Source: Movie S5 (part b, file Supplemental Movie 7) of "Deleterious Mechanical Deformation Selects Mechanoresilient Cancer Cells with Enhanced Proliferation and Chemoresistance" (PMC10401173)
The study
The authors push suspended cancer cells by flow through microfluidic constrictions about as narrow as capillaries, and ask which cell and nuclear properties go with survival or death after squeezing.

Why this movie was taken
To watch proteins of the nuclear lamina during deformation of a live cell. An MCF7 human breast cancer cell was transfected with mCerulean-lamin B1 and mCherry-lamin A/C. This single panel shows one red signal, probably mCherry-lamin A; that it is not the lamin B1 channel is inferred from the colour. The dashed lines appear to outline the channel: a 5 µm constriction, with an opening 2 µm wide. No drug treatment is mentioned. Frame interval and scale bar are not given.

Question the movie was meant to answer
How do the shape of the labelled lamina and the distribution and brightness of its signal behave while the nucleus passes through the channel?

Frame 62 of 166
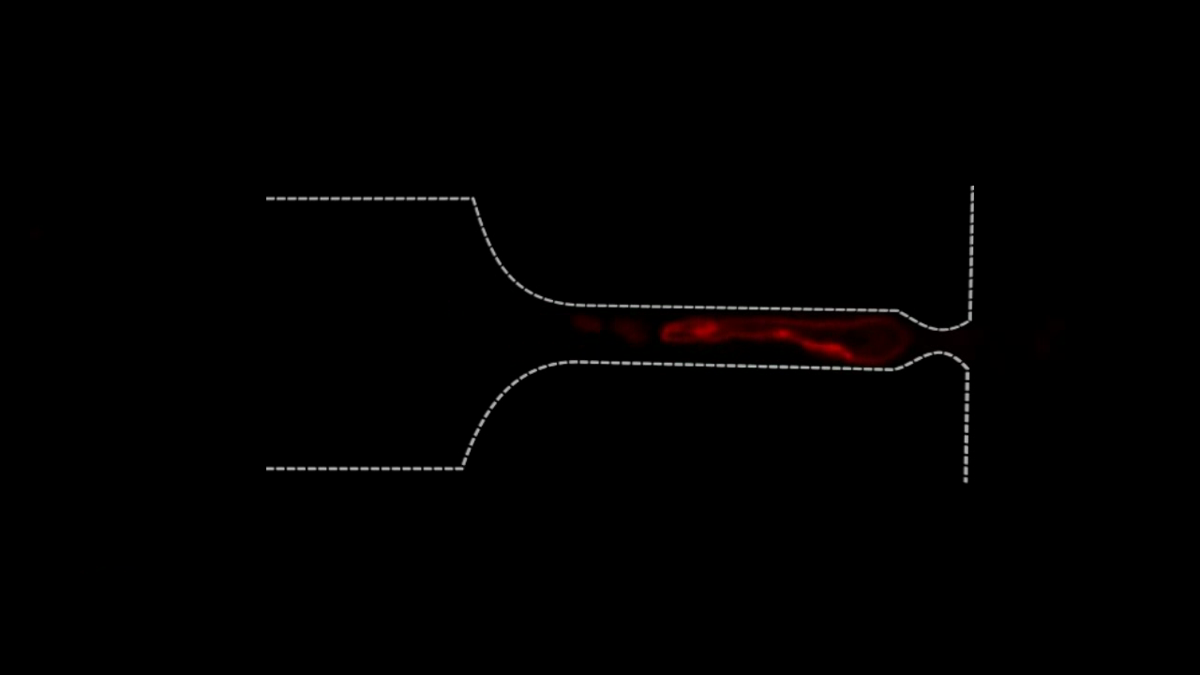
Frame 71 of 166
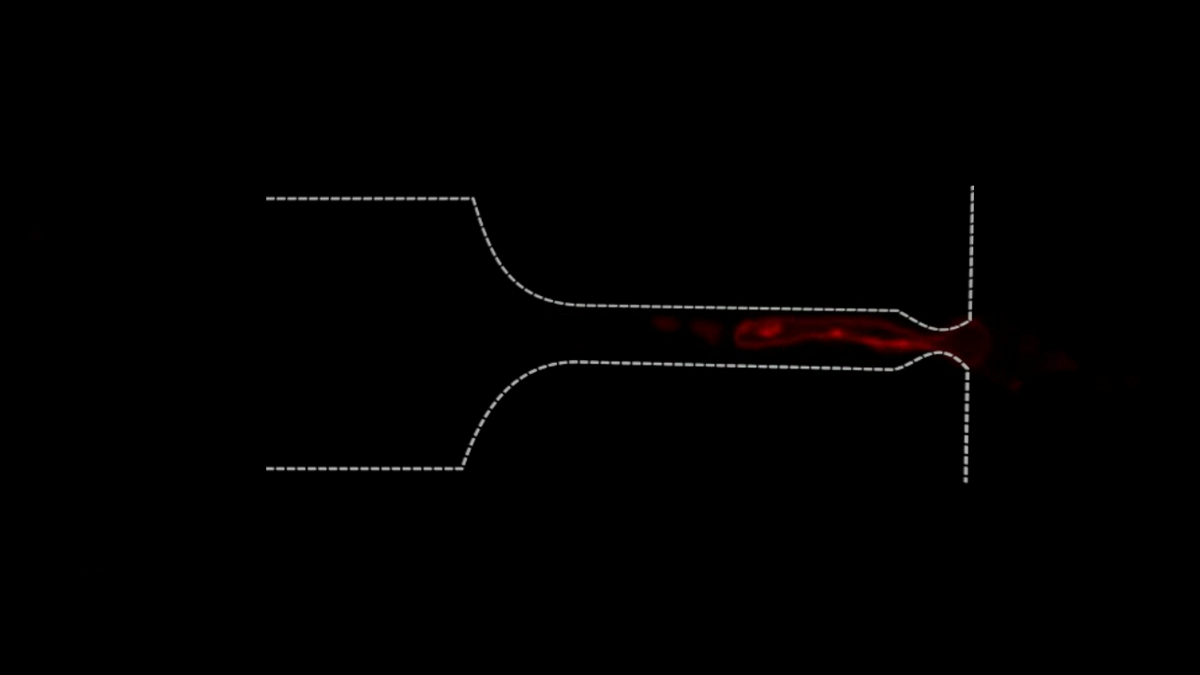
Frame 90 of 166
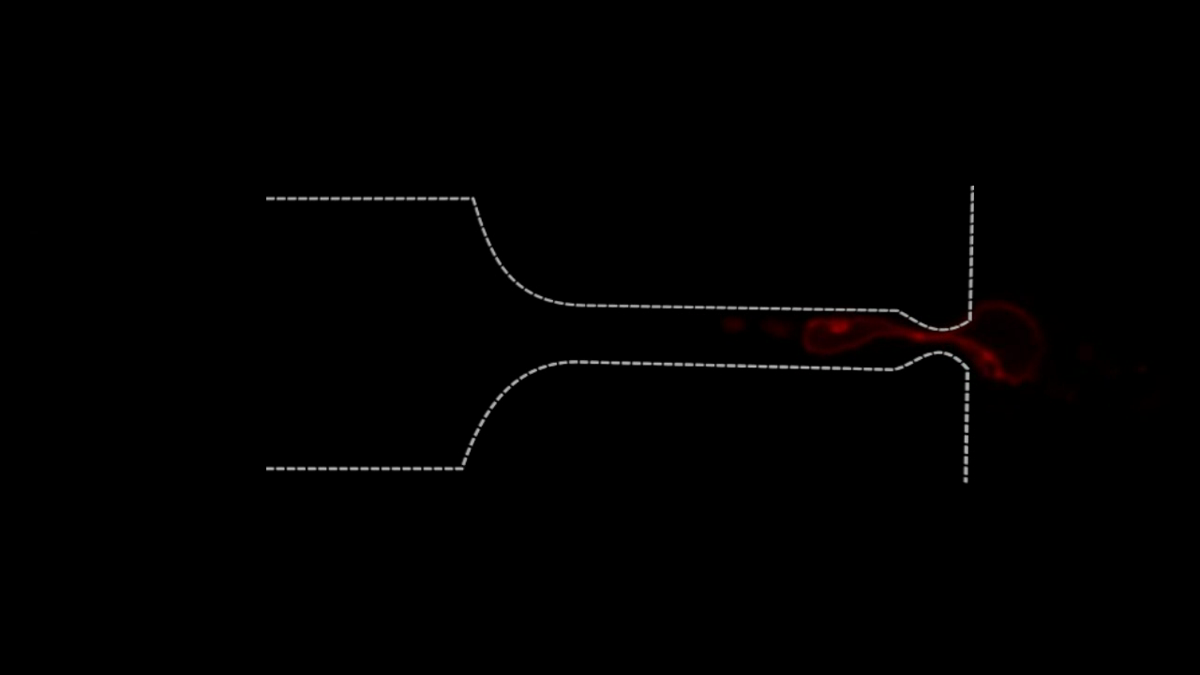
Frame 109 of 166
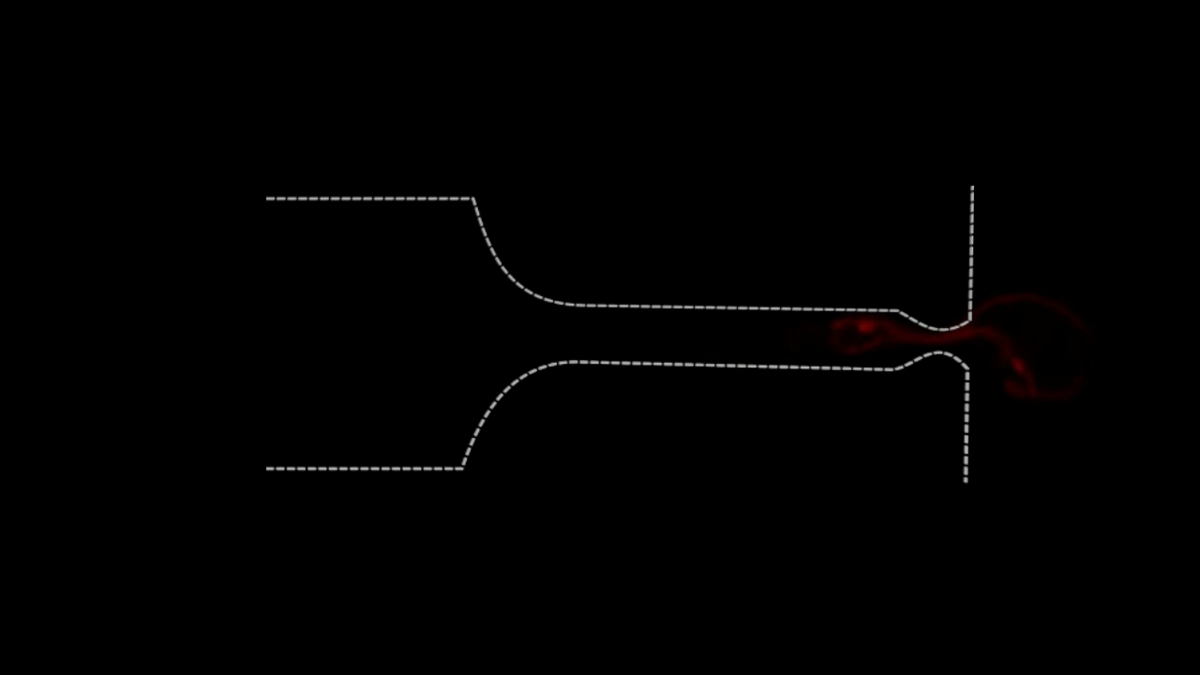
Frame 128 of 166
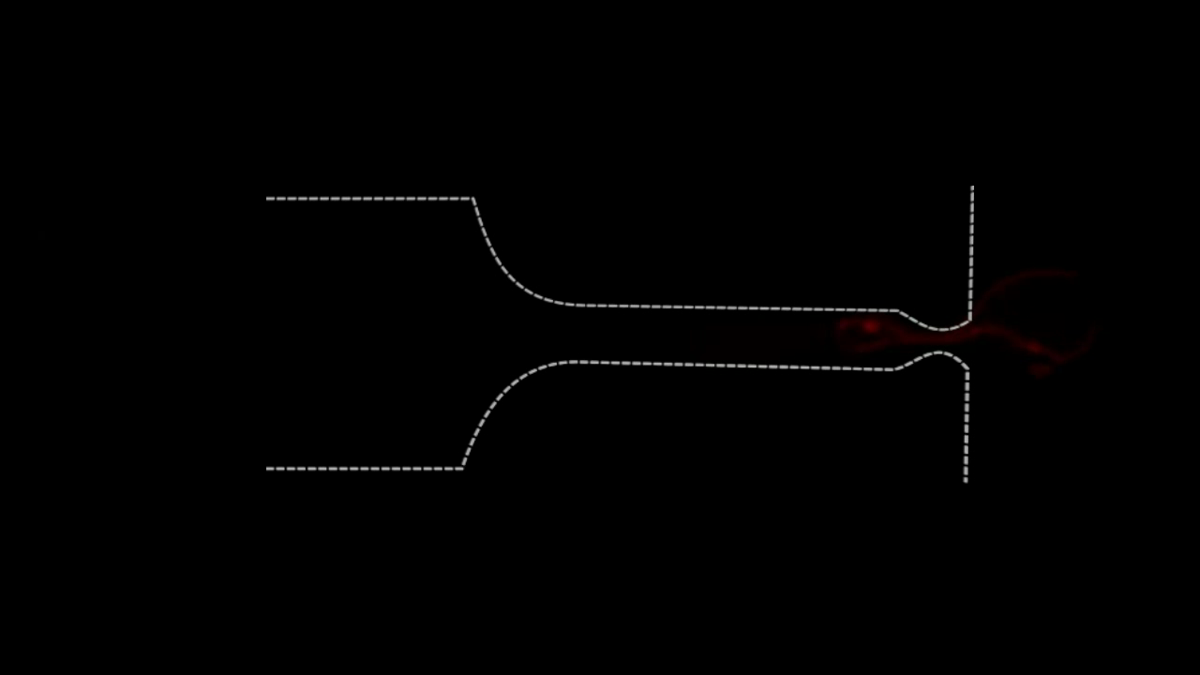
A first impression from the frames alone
Stored folds stay bright and closed while the smooth face next to them thins and opens. Seen: the bright folded band on the lower flank stays compact and indented while the upper and leading face expands, thins and opens. If folds were freely available slack, they should open before the smooth lamina fails. Inference: the folds may be cross-linked, held by chromatin or cytoskeleton, or mechanically isolated from the loaded patch, so fold position could decide where the lamina fails.

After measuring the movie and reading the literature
Nuclear folds persist while the leading tip opens
In one cancer cell squeezed out of a 2 µm gap, the folded side of the nucleus's protein shell stays folded outside the gap while the leading tip opens, and whichever stretch of that side lies in the gap lengthens and then shortens again, so the folded side is not simply rigid.

No independent cell tests this finding. It rests on one nucleus, filmed in two lamin channels, in one optical plane, with no measure of tension, pressure or membrane.

A suspended MCF7 nucleus is forced through a channel and out of a 2 µm opening. Its lower flank carries a bright, indented band. The first reader saw the band stay folded while the smooth face thinned and opened, and suggested locked or isolated folds that decide where the lamina fails.

The core picture is real in lamin A and in lamin B1 of the same cell; the files run in step. Outside the exit, two bright spots on the band stay 24 to 37 px apart while the bulb's traced area grows several-fold. The leading face is open by about frame 97 in B1 and 101 in A.

Two parts need correcting. The upper face does not clearly thin: its outline lengthens 2.2-fold and its share of the signal rises about as much, so it is mostly fed through the throat, and its dimming matches loss over the whole frame. And the fold-bearing flank is not inert: two knots move from about 60 to 95-100 px apart in the throat, then back to 72-77 px. A control pair further back stays at 75-91 px until frame 86 and then reaches 123 px as its front knot nears the exit. Lengthening therefore follows position in the throat and is not special to the fold. It argues against a rigid flank, but not against a local lock on the outer piece.

Why the tip opens is unsettled. In B1 the pole is dim long before the exit, as expected from published tip dilution (PMC8928808). Lamin A gives no clear early fall in this cell, and in the Movie 5 nucleus tip signal recovers to 0.82-1.01 of the sides. That second nucleus has no such fold band, yet the paper marks rupture at its leading tip, so a fold is not needed for tip failure; two nuclei cannot show that fold position is irrelevant.

The paper prints this cell in Figure S4f and marks the rupture without mentioning folds. It says wavy lamina is fully stretched out during deformation, which this cell qualifies. Figure 2a, one fixed nucleus ruptured away from wrinkles, is suggestive. The nearest paper noted rupture away from post-made invaginations (PMC9376816). What remains new is small: an existing fold kept its spacing beside an opening tip. Three-dimensional imaging of several folded and smooth nuclei with a membrane marker would decide.

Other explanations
(1) Folds locked by cross-links, chromatin or cytoskeleton (about 15%): for, N-C spacing is kept and the knots persist to f166; against, K-N stretches and shortens again. But K-N is a neighbouring stretch of the flank, so a local lock on N-C itself is not excluded. (2) Fold position decides the failure site (about 15%): for, the gap lies away from the fold here (1 cell) and in Figure 2a one fixed dead nucleus is ruptured on a smooth stretch with a wrinkled opposite flank; against, B1 was already low at the pole, and 1 other nucleus without a fold band ruptures at its leading tip. Two nuclei cannot decide it. (3) Optical or 3D effect (about 20%): the bright band may be apposed sheets seen edge on, and spacing changes may be rotation; against, the handover of stretch from K-N to R-K at the throat in both channels. (4) Bleaching or display scaling: accounts for the dimming of the upper face in A, not for the gap, which is also in B1 while its signal rises.

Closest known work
Nearest: PMC9376816 (opened): nuclei indented by microposts rarely rupture, and then 'the rupture did not typically occur along the invagination'. Same: failure away from an infolded region. Differs: post-made invaginations in adherent fibroblasts, no landmarks tracked. PMC8928808 (opened): lamin-B dilutes at once at the leading tip; rupture favours high curvature. Same: the failing site. Differs: no surviving folds in the passages read. PMC10308086 (opened): fold-stored excess area lets nuclei deform until taut. Differs: area treated as a shared reserve. Left as new: in one cell, an existing fold keeps its spacing beside an opening tip, and stretch passes along the flank at the throat. PMC13650492, PMC12934953, PMC13378562 and PMC11208511 were seen as abstracts only.

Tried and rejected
Withdrawn after checking: that the Movie 5 nucleus thins at its tip. Measured on a colour-map proxy, tip/side is 0.63 at f36 but 0.82-1.01 from f61 to f164; only the printed tip rupture is kept. Minimal-path tracing of the upper arc jumped onto the band and was replaced by a polar trace; its pole minima and leading third were discarded because the trace misses the edge in early frames. B1 fold/arc ratios rejected for saturation (about 250). B1 absolute trends rejected because total signal and haze rise. Eight literature searches found no paper on surviving folds beside a rupture under flow; they cover titles and abstracts only.

